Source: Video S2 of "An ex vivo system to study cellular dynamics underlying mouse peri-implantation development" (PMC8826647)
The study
The authors develop a culture for mouse embryos around the time of implantation (from embryonic day 4.5, E4.5) and use imaging, tension measurements and micromanipulation to study how embryonic and extra-embryonic tissues shape each other. The trophectoderm is the outer layer of the blastocyst; its polar part covers the epiblast, and its mural part is the remainder.

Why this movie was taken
It is one of two manipulations meant to alter tension in the trophectoderm; this one covers hours rather than minutes. The mural trophectoderm of an E4.5 embryo was cut off with needles at the mural-polar boundary and the remainder was filmed straight afterwards, in a drop of IVC1 medium under mineral oil (not in gel). Green is Cdx2-GFP, a reporter of Cdx2, a trophectoderm transcription factor. Left: transmitted light (grey) merged with green; right: green alone. Confocal, every 5 min, 13 slices 5 µm apart; whether one slice or a projection is shown is not stated. Clock hours:minutes:seconds, 0 to 4 h. Scale bar 20 µm.

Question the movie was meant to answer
How do the remaining trophectoderm cells behave, in shape and position, in the hours after the mural trophectoderm is removed?

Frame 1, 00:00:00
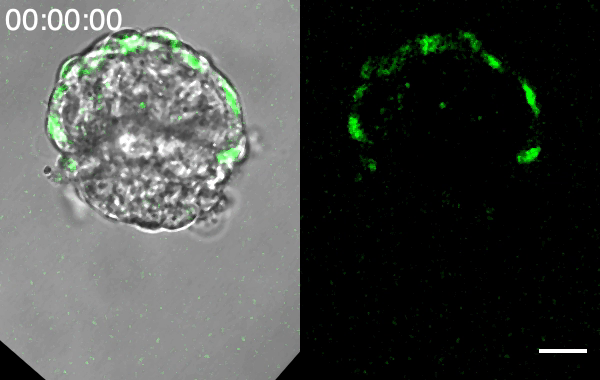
The system is what remains of an E4.5 mouse blastocyst: an inner mass of epiblast and primitive endoderm, capped by polar trophectoderm. In an intact blastocyst the trophectoderm is a closed epithelium, sealed by tight junctions. It pumps ions and water inward, so the pressurised cavity stretches its cells flat, and the mural sheet can pull on the polar cells at their shared boundary. Cutting the mural part away removes both the pressure and that pull. The experiment asks whether the polar cells, once unloaded, stay thin, thicken, retract or spread over the exposed tissue.

Right after surgery, Cdx2-GFP marks a discontinuous, roughly one-cell-thick cap over the inner mass, ending on both flanks. Several signal patches, probably nuclei since Cdx2 is a transcription factor, are drawn out along the surface, so these cells still look flattened. The patch at one margin is shorter and turned inward, which may mean that the edge cell has already lost tension. Beyond the margins, a granular bulge almost without reporter is exposed, probably primitive endoderm at the former cavity face. No open cavity remains, and the blebs near the cut probably come from damaged cells. Any recoil within seconds of cutting would already be over.

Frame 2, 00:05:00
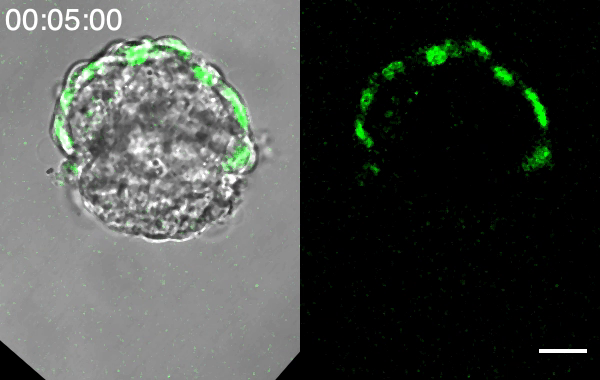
The polar trophectoderm holds its form over these first five minutes. Cdx2-GFP still marks a thin, one-cell-thick cap ending at about the same places on both flanks, and most patches remain elongated along the surface. Losing the cavity and mural sheet has therefore not made the whole cap round up at once. Any fast elastic recoil probably ended before filming, and what remains should depend on slower remodelling of actomyosin and junctions, or on cell crawling.

The clearest difference is at one margin, where the edge cell's signal is broader and dimmer and its outline bulges. This fits a cell rounding up where it has lost its mural neighbour, but the whole explant has shifted and its internal texture has changed, so a slightly different plane through the cell could look the same. The exposed bulge, probably primitive endoderm, is still uncovered: neither margin has visibly advanced over it.

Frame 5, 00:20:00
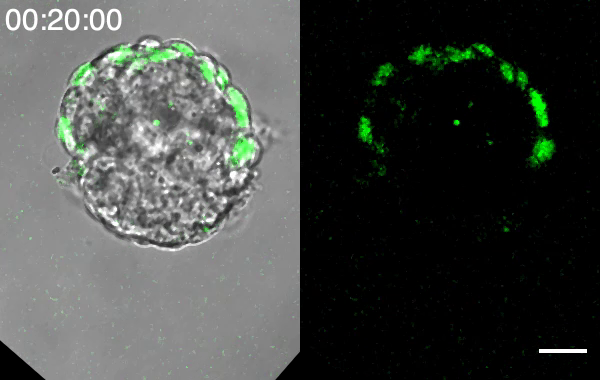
The polar trophectoderm is starting to relax from a smooth, stretched sheet into shorter, plumper cells, gradually and unevenly. Over these fifteen minutes the outer contour of the cap becomes more scalloped, with individual cells doming outward, and the rounded edge cell grows plumper, its Cdx2-GFP patch widening from about 7 to 9 µm. On the opposite flank the lowest patch shortens only slightly. Without cavity pressure or mural pull, each cell's cortical contractility can probably draw it toward a more compact shape while its junctions hold it to its neighbours. The patch beside the rounded edge cell is still elongated, so the sheet has not relaxed all at once.

The edge cell's signal is bright again, so its earlier dimness was probably a focal-plane effect, whereas its rounding looks real. The regrouped patches over the crown could be nuclei entering the plane; no division is visible.

The cap is also beginning to draw back. Both margins now lie roughly 5 µm farther from the tip of the exposed bulge than at five minutes, while the bulge itself stays uncovered. The remaining trophectoderm is thus retracting toward its crown, not spreading, although some of the gap may come from the bulge pushing outward.

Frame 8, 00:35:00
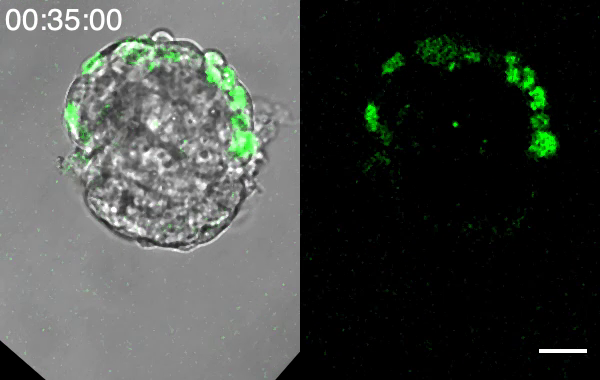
The polar trophectoderm continues to relax, most clearly on the flank with the rounded edge cell. Next to that cell, the Cdx2-GFP patch that was still long and thin at 20 minutes shortens and thickens step by step, and by 35 minutes compact patches sit close together along this flank, where the labelled layer has deepened from about 5 to 7–8 µm. The loss of stretch therefore now appears to reach past the cut edge, probably as cortical contractility rounds the cells while their junctions keep them in a sheet.

The last step is less certain. A dimmer patch appears abruptly beside the edge cell while the crown signal becomes broad and faint, so the optical plane has probably shifted, bringing another nucleus into view. No mitotic figure supports a division. The opposite flank keeps its thickness of about 4 µm, and parts of the outer contour look smoother again, so the earlier scalloping is not a steadily progressing measure of relaxation.

The margins keep receding slowly, by another 3 µm or so from the tip of the exposed bulge. Shortening of the cells along the surface and retraction of the whole cap go together, as expected if the sheet is contracting as one tissue.

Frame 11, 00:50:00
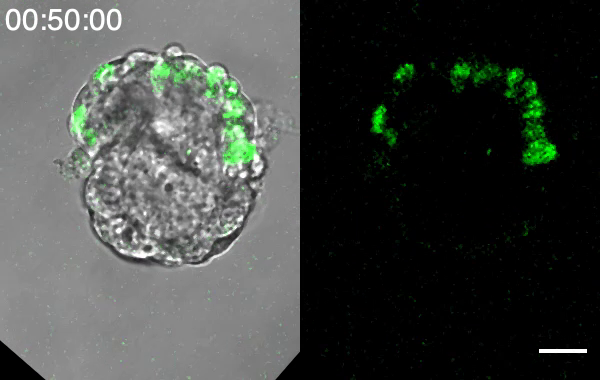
The polar trophectoderm is now thickening at its crown, so relaxation is no longer confined mainly to the flanks. The broad, faint Cdx2-GFP signal there resolves by 45 minutes into compact patches, and by 50 minutes one reaches inward, perpendicular to the surface. On the flank opposite the rounded edge cell, the upper patch also becomes slightly shorter and plumper, and the outer contour is again more scalloped. Cortical contractility without opposing stretch would explain this, cells becoming taller as their surface area shrinks. At the crown, a change of focal plane may contribute.

The cap is meanwhile becoming shallower: its labelled height from crown to margin drops from about 45 to 39 µm as both margins recede from the tip of the exposed bulge. The trophectoderm is gathering toward the crown. The edge cell's signal widens inward in the last step, perhaps by merging with its neighbour's, so it does not by itself show migration.

A dark line sharpens between the inner mass under the cap and the bulge, whose outline becomes more lobed. This could be the epiblast–primitive endoderm boundary or a collapsed cavity remnant; with no lineage marker for either tissue, the movie cannot decide.

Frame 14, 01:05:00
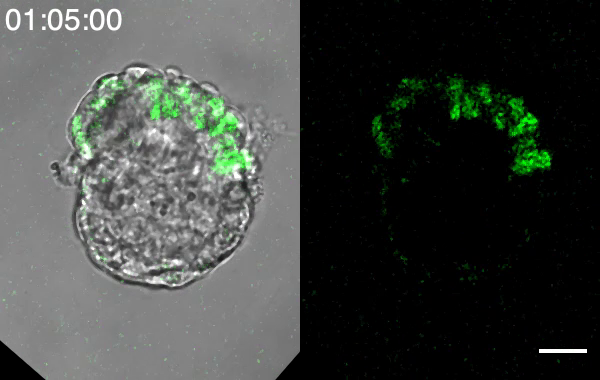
The polar trophectoderm thickens further, mainly over the crown and the flank with the rounded edge cell. The Cdx2-GFP patches there reach deeper toward the inner mass with each frame, and by 65 minutes they form a crowded band about 10 µm deep, against 6–8 µm at 50 minutes. This fits cells shortening along the surface and growing taller, their nuclei packing at different depths, as contractility acts without opposing stretch. The opposite flank does not follow: its signal stays about 4 µm thin and becomes dimmer and more diffuse. That may be uneven relaxation, or the explant tilting as it drifts some 10 µm, so that the plane cuts one side more obliquely and exaggerates the thickening elsewhere.

The cap gathers as it thickens. Both margins recede by a further 5 µm or so from the tip of the bulge, leaving more of the core's surface free of trophectoderm.

The bulge loses its lobes and becomes a smooth dome, perhaps as its cells compact. The dark line above it fades over 5–10 minutes. That weakens its reading as a stable tissue boundary, although a focal shift could also hide it. The specks along the bulge's rim are too faint to count as spreading trophectoderm.

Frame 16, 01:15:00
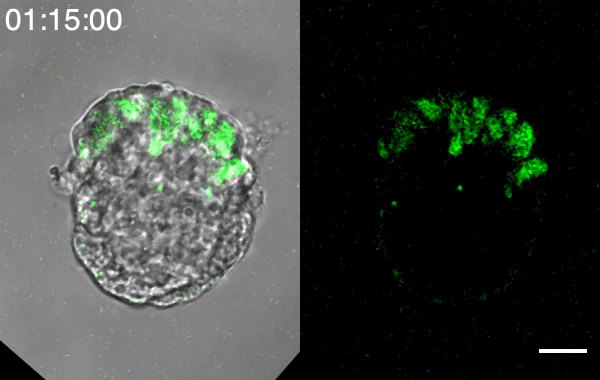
The polar trophectoderm's thickening now includes the flank that had lagged, so most of the cap is becoming a deeper, more crowded layer. There the thin Cdx2-GFP band along the surface gives way to a broad, diffuse signal reaching inward, with a compact patch above it. At the crown, the innermost patch stays bright and now lies clearly deeper than its neighbours. Unopposed contractility could be making these cells taller and spreading their nuclei over different depths. The margins recede about 4 µm more from the tip of the bulge, so gathering and thickening still go together. However, the explant has moved about 8 µm in ten minutes and its texture has changed, so it is probably rolling, and an oblique cut could add to the apparent depth, especially on the diffuse flank.

The edge cell's signal separates from its neighbour's and tapers obliquely inward, ending near a small faint spot. The cell may be tucking inward instead of spreading along the outside, though one frame cannot establish a direction of migration. The bulge remains uncovered. A bright spot about 3 µm across appears inside the inner mass, as one did on and off between 20 and 40 minutes; it is too small for an intact nucleus and may be a cell fragment.

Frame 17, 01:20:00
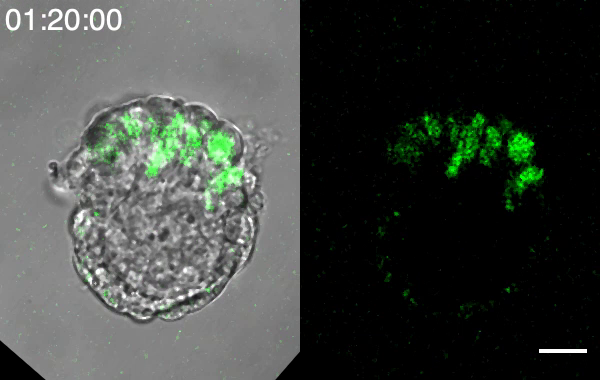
The polar trophectoderm keeps its thickened form, and some of its cells now look distinctly tall. At the crown, the deep Cdx2-GFP patch and the signal above it form an oblique column reaching from near the surface toward the inner mass, and the outer contour is scalloped again. This fits cells lengthening inward as they narrow along the surface, although nuclei stacked in different cells could make the same column. The cell beside the edge cell now has a compact, nearly round signal. The edge cell's inward taper persists and almost joins the small spot at its tip, which strengthens the reading of an inward-tucked shape, but not yet of migration.

The cap also narrows abruptly, its labelled span falling from about 71 to 63 µm as the lowest signal on the opposite flank disappears. The direction continues the earlier retraction, but the explant moves 6 µm in the same step, so a turn of the plane probably supplies much of this jump.

The bulge shows a clearer surface layer around a granular core. Calling it all primitive endoderm was probably too broad: the layer may be primitive endoderm around epiblast. Its weak, scattered specks do not show trophectoderm spreading. The tiny spot inside the inner mass is gone.

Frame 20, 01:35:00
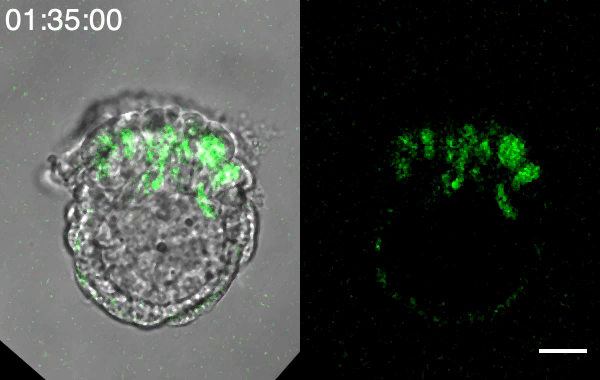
The polar trophectoderm is extending deeper beside the inner mass, now at two places. Below the edge cell, the thin inward taper lengthens and brightens by 85 minutes, then separates by 90 minutes into an elongated Cdx2-GFP body that persists at 95. I had read this taper as part of the edge cell; it is more likely a second nucleus, in a cell tucked between the rounded core and the tissue flanking it. It could have moved inward or simply come into focus, and no division figure is visible.

At the crown, the deep signal briefly sharpens into an oblique streak, then becomes a dimmer, compact patch just above the core. The cap thus remains several nuclei deep, consistent with tall or layered cells. In intact embryos polar trophectoderm goes from squamous to columnar and then multilayered; one study finds that it then folds inward by apical constriction (PMC6686005), another finds no folding but an inversion of cell polarity (PMC10157138). Lost tension may permit the first of these steps here. But from 85 minutes a blurred crescent lies outside the cap, so tilt or a focal shift may exaggerate the depth.

The core, probably epiblast, has a clearer rounded border. Its outer layer still shows only faint specks, so trophectoderm is not visibly spreading around the outside.

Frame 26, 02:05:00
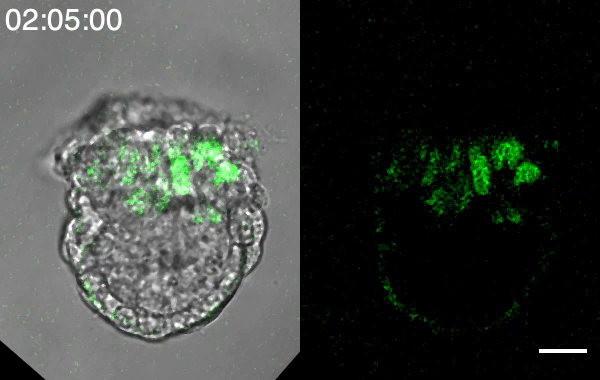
The polar trophectoderm reorganises from a crowded band into a layer containing one distinctly upright body. Between the crown and the two compact edge nuclei, Cdx2-GFP sharpens by 110 minutes and then lengthens toward the core, from about 13 to 20 µm by 125 minutes at a steady width near 8 µm. A nucleus stretched along a cell that grows tall as it narrows would look like this, and cortical contractility could drive it. But the neighbouring nuclei are only 10–14 µm long, so two overlapping nuclei are also likely. The cap as a whole does not deepen in this interval. Its outer contour flattens beneath the blurred mass outside it, which may owe more to the plane than to the cells. The crown's deep patch spreads into a broad, dim cluster, so deep nuclei persist, but their number is uncertain.

The tucked nucleus breaks into two small bodies by 115 minutes, then dims. Fragmentation or separate nuclei moving through focus are likelier than division, as no mitotic figure appears.

A dark line between cap and core persists from 110 minutes, reviving its reading as a tissue boundary or narrow cleft. The granular outer layer, probably primitive endoderm, now reaches higher along both flanks, close to the level of the deepest trophectoderm signal.

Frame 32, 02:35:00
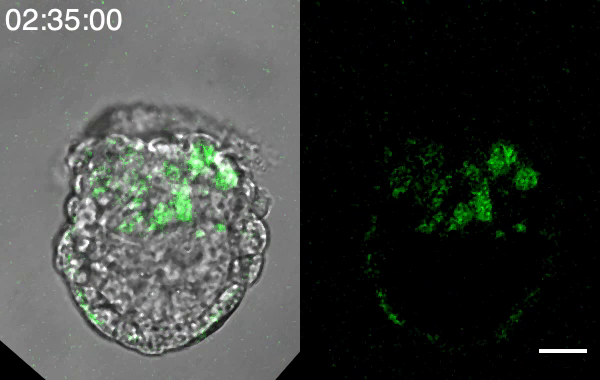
The polar trophectoderm's labelled nuclei now lie deeper, while the outer surface stays closed and roughly flat. The upright Cdx2-GFP body lengthens to about 25 µm by 140 minutes, tapers at its outer end by 150, and at 155 is a shorter, 14 µm body at the core border, roughly 10 µm farther from the surface than at 125. At its longest it was about twice the length of the edge nuclei, so it was probably two overlapping nuclei, the outer one fading from the plane. Beside it, the dim deep cluster sharpens into a slanting row of bodies along that border. The two edge nuclei stay compact and superficial, so this is not simply the whole explant drifting.

A narrowing outer end and inward-shifted nucleus would also fit apical constriction, which one study of intact embryos implicates in folding polar trophectoderm (PMC6686005) while another sees no fold (PMC10157138). Here no furrow forms and actomyosin is unlabelled, so that is a guess.

The deepest labelled cells stay about 55 µm from the explant's far pole, so they are not yet compressing the core; the explant as a whole grows slightly longer. The cap–core line blurs again. The tucked bodies brighten briefly, then dwindle, and the rim still shows no advancing trophectoderm sheet.

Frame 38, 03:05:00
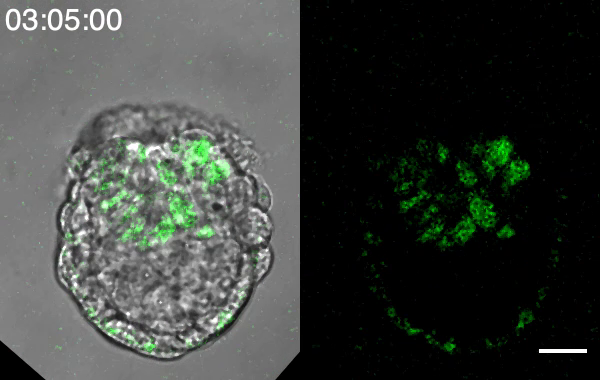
The polar trophectoderm is organising its deep nuclei into a fan, as expected if tall cells converge toward a narrow outer surface. On the flank opposite the edge cells, diffuse Cdx2-GFP resolves from about 170 minutes into slanting, elongated bodies. With the deep row along the core border and a patch under the edge nuclei, they surround a signal-poor centre below a shallow dip in the crown. The bodies keep their places for several frames, so this is more than flicker. Apical constriction is still a guess: the dip is slight, and a clearer focal plane could reveal existing nuclei.

The labelled domain deepens from about 33 to 39 µm, with the deep row only a few micrometres lower, so inward movement has slowed. The tucked specks give way to one compact body from 170 minutes; I read them too readily as possible fragments, and a nucleus returning to focus is likelier.

The outer layer around the core, probably primitive endoderm, is granular and clearly separate, and on the edge-cell side its cells now reach up beside the deep trophectoderm nuclei, overlapping them. The endoderm layer, not the trophectoderm, is extending along the outside, or the cap is sinking into it. Its rim spots brighten but remain scattered, possibly autofluorescent vesicles.

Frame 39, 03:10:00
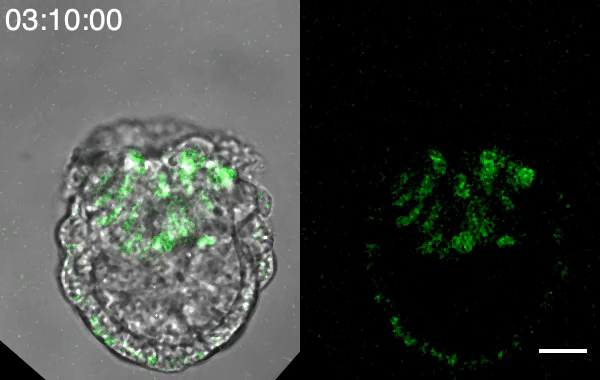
The polar trophectoderm keeps its fan of deep nuclei, and the arrangement now looks more ordered. On the flank opposite the edge cells, Cdx2-GFP forms clearer slanting streaks that point toward the crown dip, and signal brightens at the surface beside the dip. Elongated nuclei converging on one outer point fit wedge-shaped cells with narrow outer ends, so local apical constriction becomes somewhat more plausible. Sharper focus could also bring out the alignment, and the dip has not become a definite furrow.

The deep row has not moved farther inward: the whole explant shifted by about 5 µm, and the row shifted no more than the core did. The bright deep cluster becomes more diffuse, while the tucked nucleus stays compact, supporting its reading as one intact nucleus. The two edge nuclei now lie farther apart, the inner one nearer the dip; that may be a real rearrangement or a different plane through them.

The rim spots remain scattered around the core's outer layer, with no advancing trophectoderm sheet.

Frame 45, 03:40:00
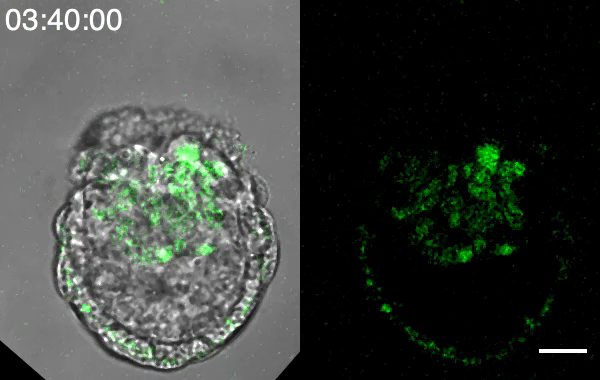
The polar trophectoderm is still deepening slowly while its crown indents more clearly. The two compact Cdx2-GFP bodies at the core border stay identifiable throughout and end about 5 µm closer to the opposite pole than at 03:10. Measured against the explant's far rim, this is not whole-explant drift, so slow inward movement has resumed, although a gradual tilt could contribute.

The crown dip becomes a notch between two rounded shoulders, with a cell bearing a bright nucleus doming beside it. Apical constriction could produce such a notch, but rounding of the cells on either side would too. The fan is weaker evidence than I suggested: its slanting streaks blur from about 200 minutes and the surface signal beside the dip fades, while signal crowds into the edge-nuclei side. Uneven focus may explain part of this asymmetry.

The outer layer, probably primitive endoderm, follows a smoother contour and climbs the flank opposite the edge cells by about 10 µm or more, so it now sheathes the deep trophectoderm on both sides. In intact embryos visceral endoderm likewise comes to cover extra-embryonic ectoderm, apparently passively as that tissue folds (PMC6686005). Its rim specks remain discrete, so trophectoderm is gathering or stacking inward within this sheath, with no visible spreading of its own around the core.

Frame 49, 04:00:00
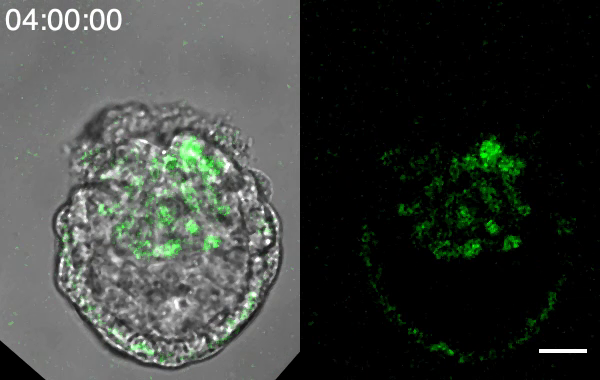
The polar trophectoderm ends the movie as a deep, many-nucleated mass that has largely stopped advancing. The two Cdx2-GFP bodies at the core border go no deeper: they shift 3–4 µm outward, more than the bright superficial nucleus (2 µm) or the far rim (1 µm), so the slow inward movement I reported at 03:40 may have been partly tilt. A third compact body sharpens just above them from 03:50 and persists, probably a nucleus coming into focus, with no division figure visible. The crown notch persists without deepening, so it is a stable indentation but not a progressing fold. The blurred mass outside the cap becomes a sharper granular crust with almost no reporter, more like shed or damaged material than trophectoderm.

Over four hours, a thin cap drew its margins in and became a Cdx2-GFP domain about 45 µm deep, through cells shortening, growing taller and probably stacking inward. The outer layer, probably primitive endoderm, now overlaps it by nearly 30 µm on the flanks. Spots in that layer have brightened several-fold since 01:15 and form an almost continuous row, yet stay far dimmer than the cap, so trophectoderm has not clearly spread around the core. Released tension fits this outcome, but without an uncut control or force measurement here, the movie cannot prove it.

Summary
In the intact blastocyst, cavity pressure and the mural sheet are thought to keep polar trophectoderm stretched. Cutting removed both loads.

At 00:00 Cdx2-GFP marked a thin cap, about 4 µm deep, with mostly flattened cells, reaching down both flanks. From about 00:20 its patches shortened and thickened, unevenly, and by 00:50 most were compact. Meanwhile both margins drew back: by 01:15 they lay over 20 µm farther from the bulge's tip, and the cap's height from crown to margin fell from about 52 to 32 µm. By 01:20 the cap covered much less of the outer surface and was several nuclei deep. Upright signal at 01:50–02:20 suggested columnar cells, or overlapping nuclei, and deep nuclei formed a row along the core border by 02:35. A shallow dip at the crown at 03:05 became a notch by 03:40, then stopped deepening. At 04:00 the Cdx2-GFP domain was about 45 µm deep, above a core that is probably epiblast, and a probable primitive endoderm layer had extended up both its flanks.

Cortical contractility without opposing stretch would explain the shortening and retraction; apical constriction or inward slipping might add the later depth. Neither was measured.

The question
The movie answers partly. The remaining trophectoderm cells mostly lose their flattened shape within the first hour (compare 00:00 with 00:50). The cap gathers toward the crown and deepens (01:20), with nuclei well below the surface at 03:05 and 04:00. The tissue retracts and thickens inward instead of visibly spreading over the exposed core.

Individual behaviour is less clear. With no membrane marker, tall cells and stacked cells look alike. The explant travelled about 24 µm between 00:50 and 01:20 and probably rolled, so single nuclei cannot be followed reliably and part of the apparent depth may be an oblique cut. Without an uncut control, the movie cannot attribute the change to lost tension; wounding or normal development could contribute, since intact polar trophectoderm also turns from squamous to columnar and multilayered (PMC6686005).

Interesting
1. The deep Cdx2-GFP domain ends up nested inside the outer layer, whose flanks rise from roughly 50 µm above the far pole at 01:20 to over 75 µm at 04:00, overlapping it by nearly 30 µm. This resembles the early egg cylinder, where visceral endoderm comes to surround extra-embryonic ectoderm, apparently passively (PMC6686005). In another movie of this study, a mural-trimmed embryo in gel shows outer-layer nuclei lining both flanks of a central tissue by about 6 hours. Either tissue could be moving. Moderately sure of the nesting; tilt could exaggerate it. Test: a GATA6 or SOX17 reporter with membrane label, in 3D.

2. The crown notch, with deep nuclei fanned beneath it at 03:05, could mark local apical constriction. Whether intact embryos fold this tissue that way (PMC6686005) or invert its polarity without folding (PMC10157138) is disputed. Low confidence: neighbouring cells rounding up could also produce a notch. Test: image myosin and ZO-1, and inhibit ROCK.

3. Faint spots in the outer layer brighten about fivefold between 01:15 and 04:00 and become nearly continuous, while the core stays dark. They could be autofluorescent endocytic vesicles, since visceral endoderm is rich in apical vacuoles and lysosomes (PMC6629654), or weak reporter in a few thin trophectoderm cells. I favour vesicles, with low confidence, so hidden spreading is not fully excluded. Test: film reporter-negative explants and stain for CDX2 and an endoderm marker.

